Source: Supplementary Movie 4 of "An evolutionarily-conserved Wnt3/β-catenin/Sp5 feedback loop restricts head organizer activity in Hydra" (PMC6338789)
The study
The authors work on the freshwater polyp Hydra, which regrows a head after being cut in two. They silence the transcription factor gene Sp5 (HySp5) by electroporating siRNAs into whole animals, and examine what this does in intact and in regenerating animals.

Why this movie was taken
It records the feeding behaviour of a head-regenerating HySp5(RNAi) animal 5 days after amputation. In the regeneration experiments, animals received Sp5 siRNAs twice and were cut at mid-gastric level 24 h later. Live Artemia (brine shrimp larvae) are offered as food. A separate movie shows a scramble-siRNA control at the same stage. This is a single view of a live animal in colour on a dark background; no fluorescent marker or stain is mentioned. The file has 225 frames. No clock or scale bar is seen in the first and last frames, and the frame interval, scale and Hydra strain used for the movie are not given.

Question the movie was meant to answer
How does an animal that has regenerated after Sp5 silencing behave when live prey are present?

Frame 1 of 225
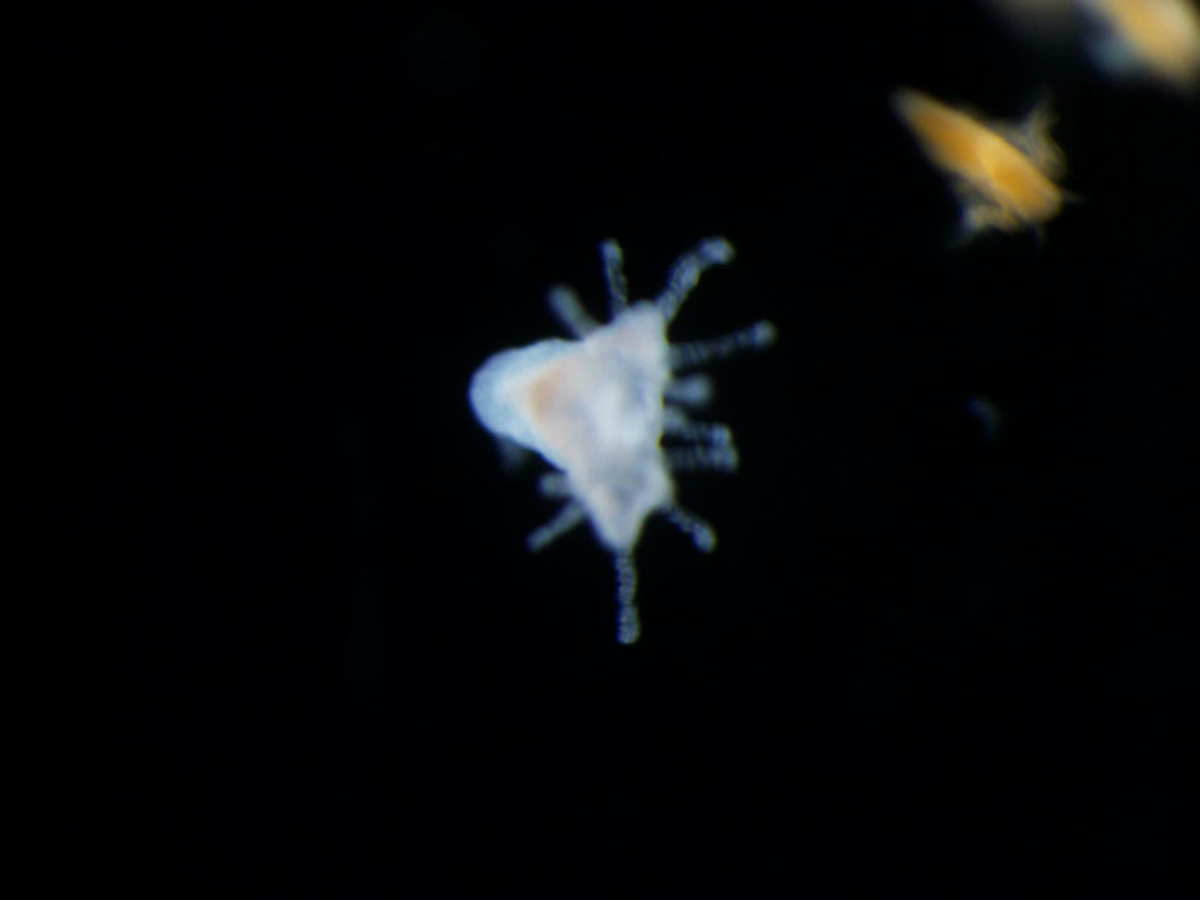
This Hydra has rebuilt its upper body after mid-gastric bisection, and the movie tests whether what it rebuilt can feed. A Hydra is a two-layered epithelial tube with a foot at one end and, at the other, a mouth-bearing dome (hypostome) ringed by tentacles. Tentacle battery cells carry nematocytes that harpoon and hold prey. In normal Hydra, glutathione leaking from wounded prey makes the tentacles bend inward and the mouth open, through contraction of the epithelial muscle cells under nerve-net control. From other work, Wnt/β-catenin signalling drives head formation, and Sp5 is a transcriptional repressor that restrains Wnt3, so losing it could allow extra head tissue [PMC11201823].

The animal is still unfed and apparently contracted: its body is squat, tapering to a rounded end that is probably the foot. About a dozen short tentacles, beaded with what are likely nematocyte batteries, project mostly from a broad apical region, more than the roughly six usual for one head. They sit around two projecting corners and between them, and two short, out-of-focus stubs also stick out from the flank between one corner and the foot-like end. This hints at more than one head, but no mouth can be resolved. Two Artemia nauplii, coloured by their yolk and pigment, are nearby but untouched, and no tentacle is yet folding inward, so the feeding response has not visibly begun.

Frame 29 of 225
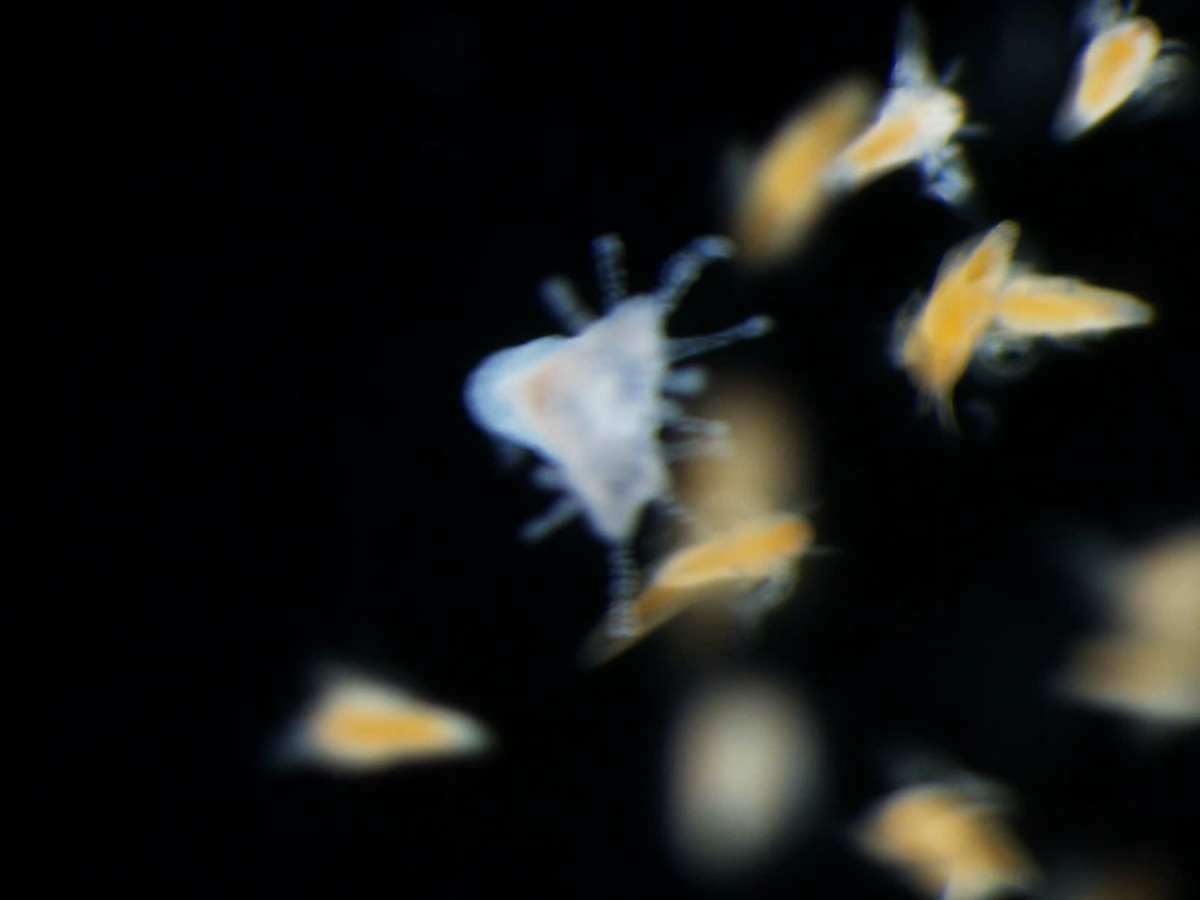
The prey now reach the tentacles, but the Hydra has not visibly begun to feed. Artemia nauplii row in with their beating antennae, going from two to about ten around the polyp, while its body and tentacles keep nearly the same posture. It therefore isn't hunting: Hydra is an ambush predator and depends on prey bumping into its nematocytes.

By frame 24 a nauplius lies beside the tip of the long tentacle at one projecting corner, and in frame 29 one lies across that tip. An out-of-focus nauplius overlaps the central tentacles but is probably at a different depth. In Hydra generally, touch combined with prey chemicals fires the nematocytes within milliseconds, well before any tentacle bends. This tentacle may just have harpooned its first prey, but a passing swimmer would look the same in one frame. It is still straight, so neither capture nor a glutathione-triggered response is shown yet; a nauplius that stays attached would settle it.

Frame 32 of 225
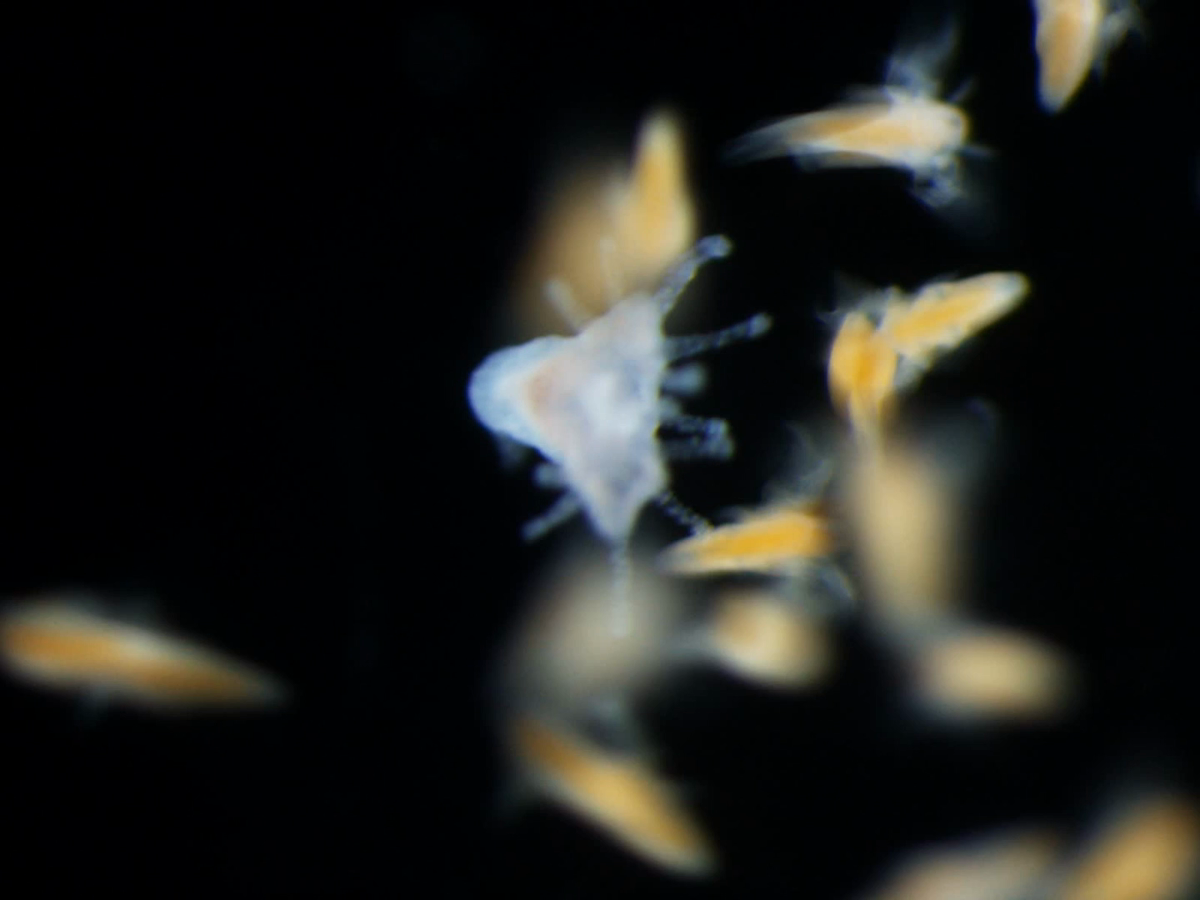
The regenerated tentacles may now be catching prey, though on a different tentacle from the one I singled out earlier. The nauplius lying across the long corner tentacle slides clear by frame 31, leaving that tentacle straight, so it was not held there. The same nauplius stays in line with the tip of the neighbouring, obliquely projecting tentacle from frame 30 to frame 32, while several other nauplii swim well away from where they were.

That persistence fits tethering by discharged nematocytes, whose tubules can pierce or entangle prey while toxin takes effect. The nauplius's limbs keep changing position, so it isn't paralysed. A free swimmer could also linger, as one well away from the polyp does, so capture is likely but not proven.

The polyp's body and other tentacles hold their posture, and no tentacle carries prey inward. Holding prey and bending to feed are separate steps, and only the first may have started.

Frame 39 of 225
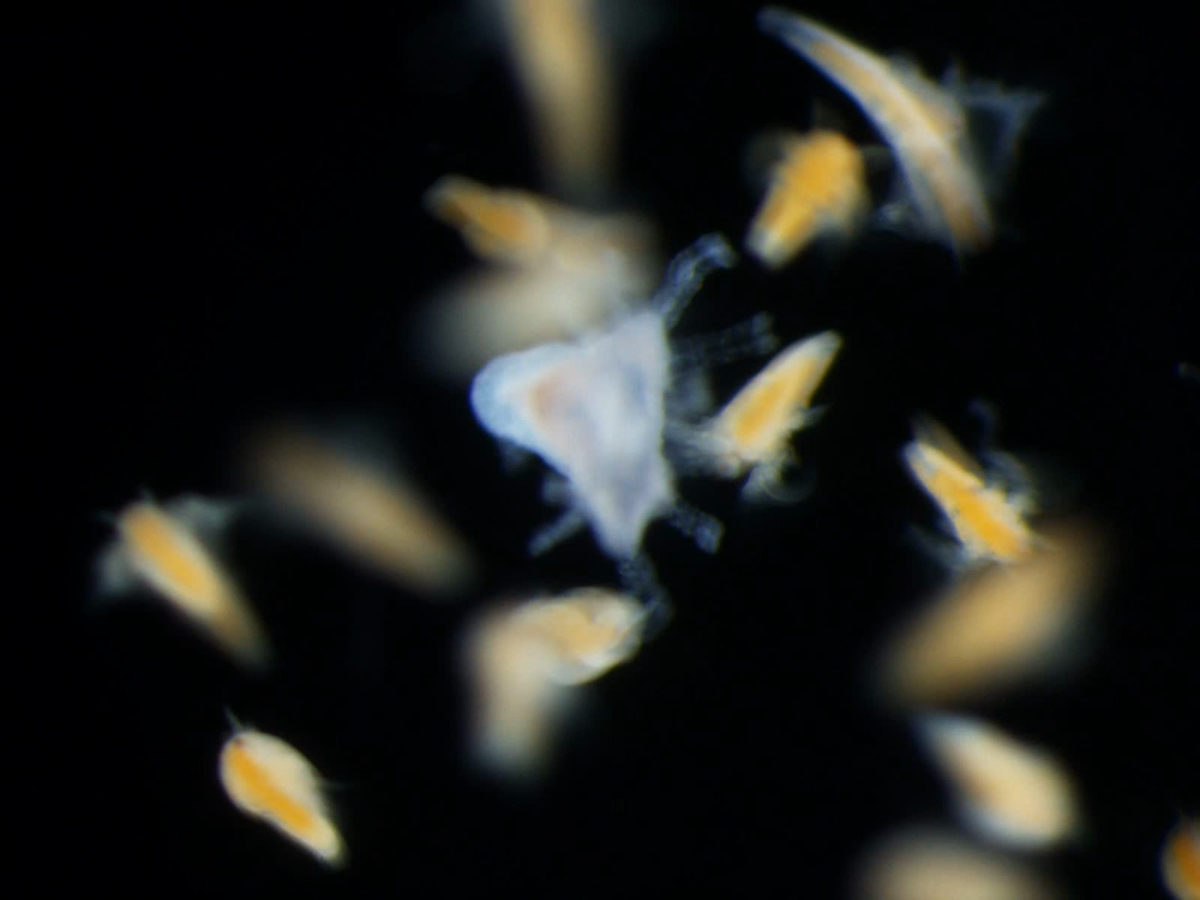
The Hydra now shows its best evidence of prey capture, at the long corner tentacle I had earlier ruled out. A nauplius reaches that tentacle's tip by frame 34 and stays with it through frame 39, turning in place while its neighbours swim off. By frame 39 the tentacle, straight at frame 32, is kinked sideways beside the prey. Discharged nematocytes probably tether the animal, and its struggling would tug the soft tentacle; active contraction by the epithelial muscle cells could also bend it. The bend isn't clearly toward the body, so it is not yet a feeding movement.

The capture I proposed at the oblique tentacle now looks wrong: that nauplius drifts off after frame 34, still beating its limbs, so any nematocyte hold was too weak to keep it. Another nauplius presses its limbs against the central tentacles in frames 38–39, too briefly to call it caught. The body keeps its squat posture, and no mouth opening is visible.

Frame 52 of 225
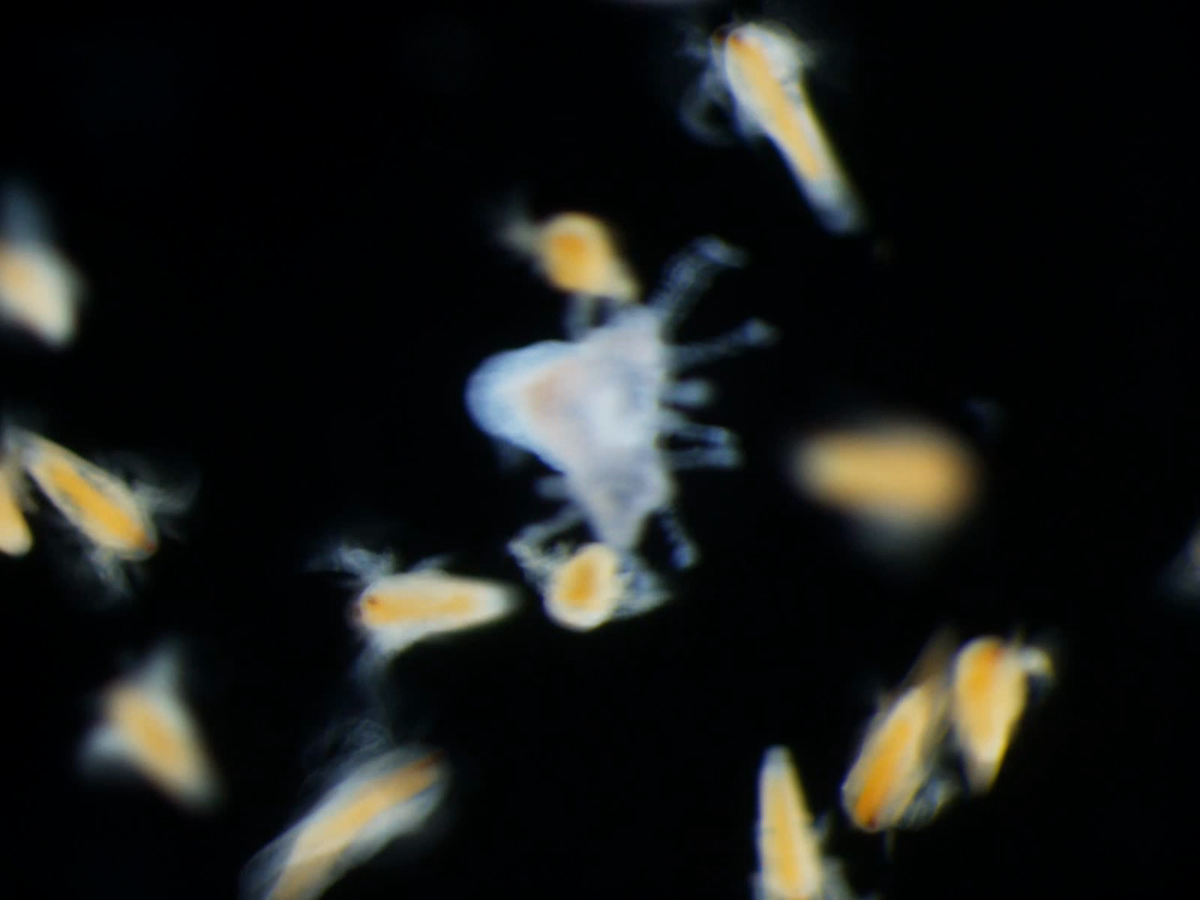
The Hydra now seems to be holding prey at both projecting corners, and at one it is probably drawing the catch in. The nauplius tracked earlier stays with the long corner tentacle throughout. That tentacle looks fairly straight again in frames 43–45, so its kink was probably a passive tug by the prey. Between frames 45 and 48 the nauplius moves up close to the corner, the tentacle shortens or disappears behind it, and a neighbouring tentacle reaches alongside. This fits contraction of the tentacle's epithelial muscle cells, though the prey could partly have pushed itself inward.

At the opposite corner, a second nauplius arrives around frame 43 and remains beside a short tentacle through frame 52, suggesting working nematocytes there too. The nauplius at the central tentacles swims away, so it was not captured. The other tentacles stay outstretched and no mouth opening is visible: any pulling is local, without a coordinated feeding response across the polyp.

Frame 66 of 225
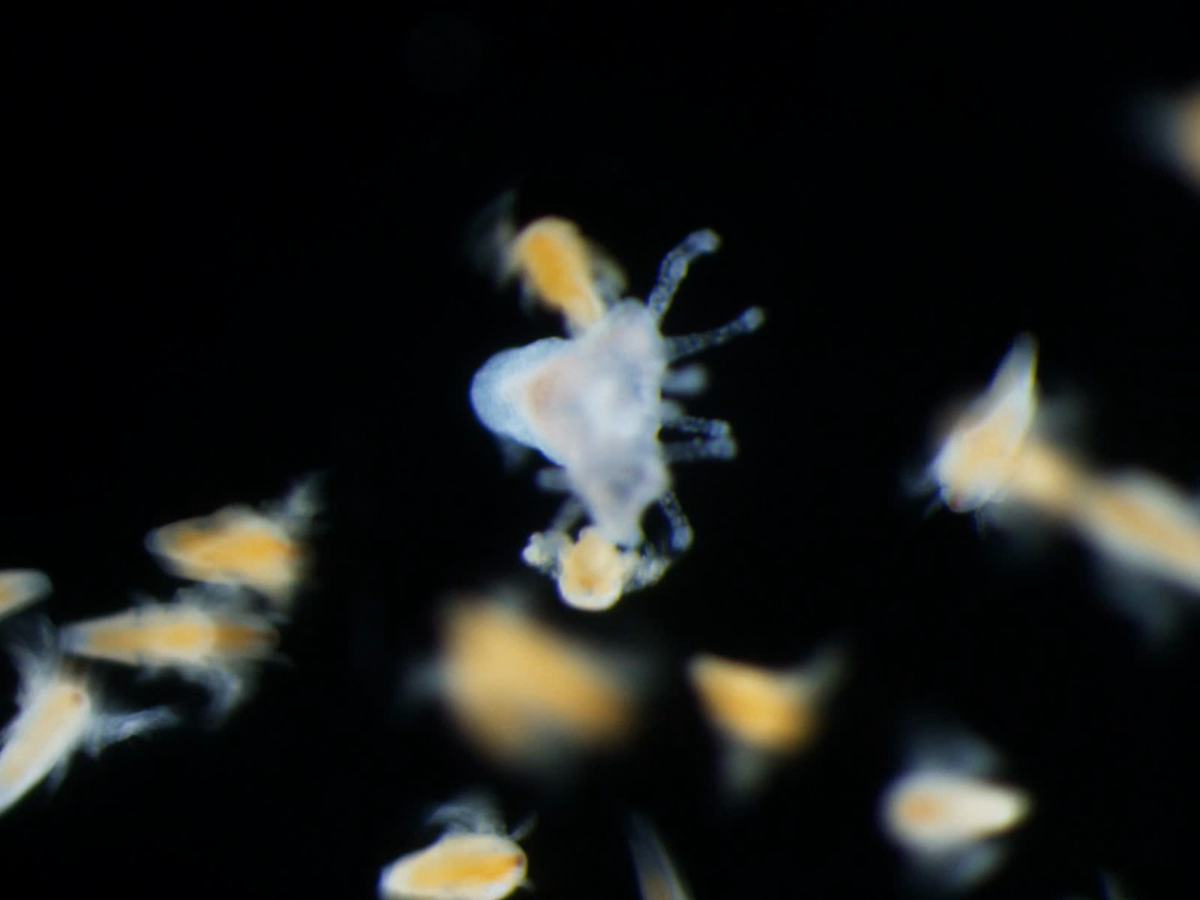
The Hydra keeps both catches and draws them against its two projecting corners, so the tentacles there can hold prey and probably also retract. At the corner with the short tentacles, the nauplius was held slightly off at frame 52. Between frames 54 and 55 its rear end swings off one tentacle toward its neighbour. That neighbour then shortens to a stub beneath it, and the rear touches the corner at frame 61, lifts briefly and rests there by frame 64. Contracting epithelial muscle cells would shorten the tentacle this way, but the prey still moves its limbs and may have turned itself.

At the opposite corner, the nauplius ends slightly closer to the body, and the flanking tentacle, fairly straight at frame 52, now hooks toward it. This is the clearest inward bend so far and fits a local response to prey chemicals such as glutathione; passing swimmers hid part of the move.

The tentacles between the corners stay outstretched. Two separate sites handling prey strengthens the idea of more than one head, but neither site shows a mouth opening or swallowing.

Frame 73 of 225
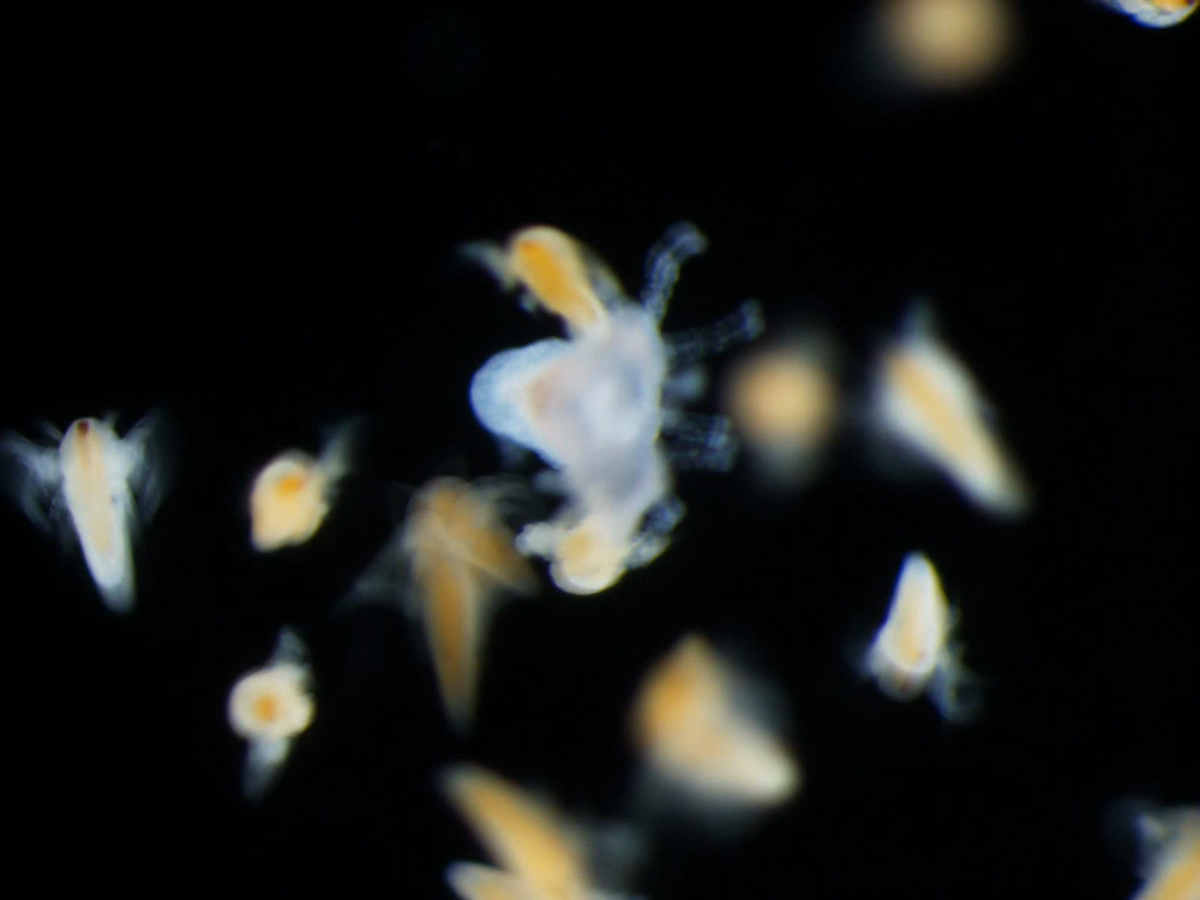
The Hydra is drawing the prey at the long-tentacle corner closer in, continuing the local feeding response. The flanking tentacle that hooked toward this nauplius shortens and curls further, and the gap between prey and corner closes from about frame 68 onward. By frame 73 the pale corner tissue appears to spread against the nauplius. Contracting epithelial muscle cells in several tentacles probably do the pulling. The corner tissue could be starting to spread around the prey, as a mouth-bearing hypostome would, but a slight loss of focus on the polyp blurs that boundary and no mouth rim is visible. This prey holds much the same posture throughout, so nematocyte toxin may be subduing it.

At the opposite corner, the nauplius stays attached by its rear end while its limbs still change position, so it is held but not paralysed. The tentacles between the corners remain outstretched, so the response is still confined to the tissue handling prey.

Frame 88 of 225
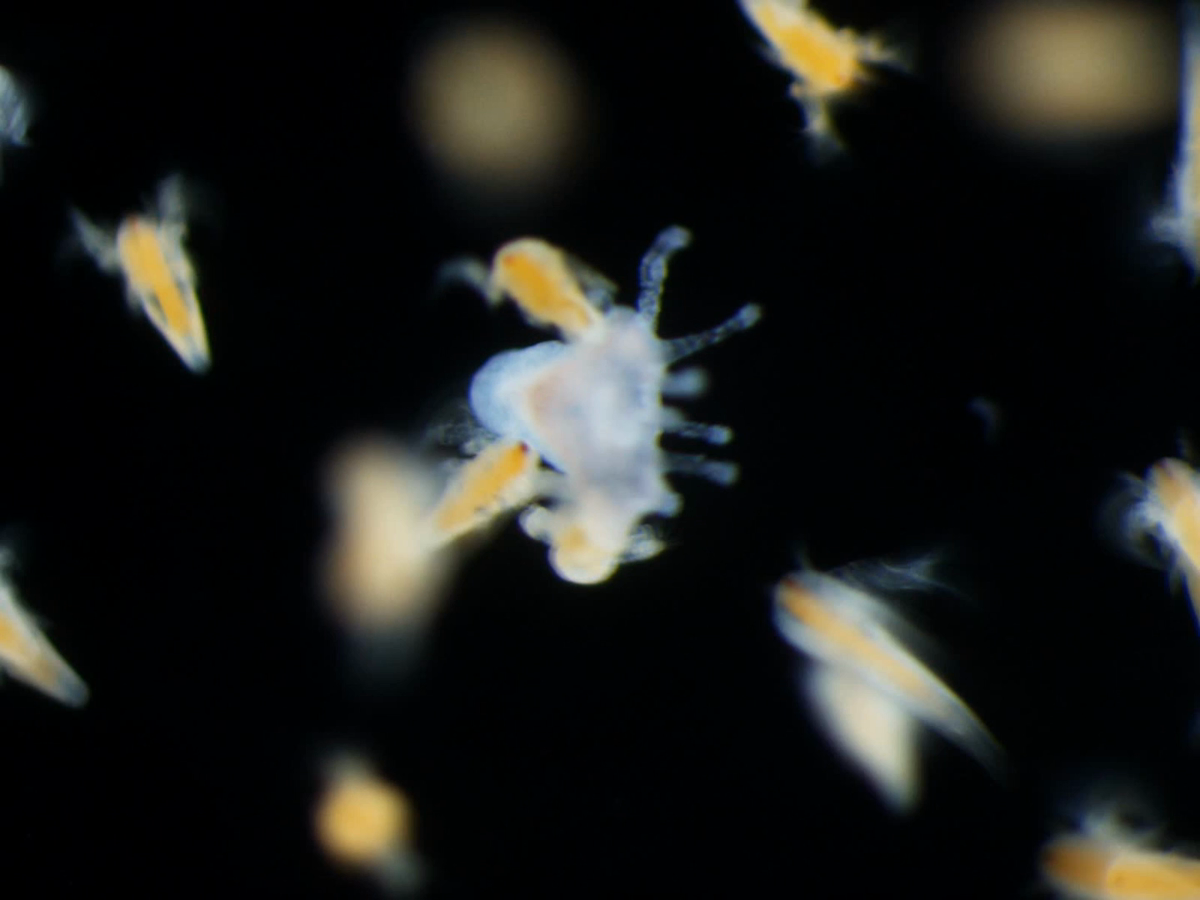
The Hydra keeps both catches and makes slow progress at one corner, which suggests it has moved from catching prey to handling it. At the long-tentacle corner, pale tissue now seems to cover more of the nauplius, leaving mainly a rounded end exposed, and the flanking tentacle stays curled against it. This fits hypostome tissue creeping over the prey as epithelial muscle cells relax and stretch the mouth, now seen in sharper focus than before. Curled tentacles packed around the prey could look similar, and I still can't see a mouth rim.

At the opposite corner, the nauplius remains anchored by its rear end and its limbs still shift, with no sign of being swallowed. Another nauplius comes in head-first along the flank at frames 86–87 and keeps its head there while its rear swings at frame 88. It has run into the place where two short tentacle-like stubs stick out between the long-tentacle corner and the foot-like end, so this may be a third capture, though two or three frames cannot rule out a collision.

The tentacles between the corners stay extended despite two feeding sites, so any spreading signal through the nerve net or water has not visibly recruited them.

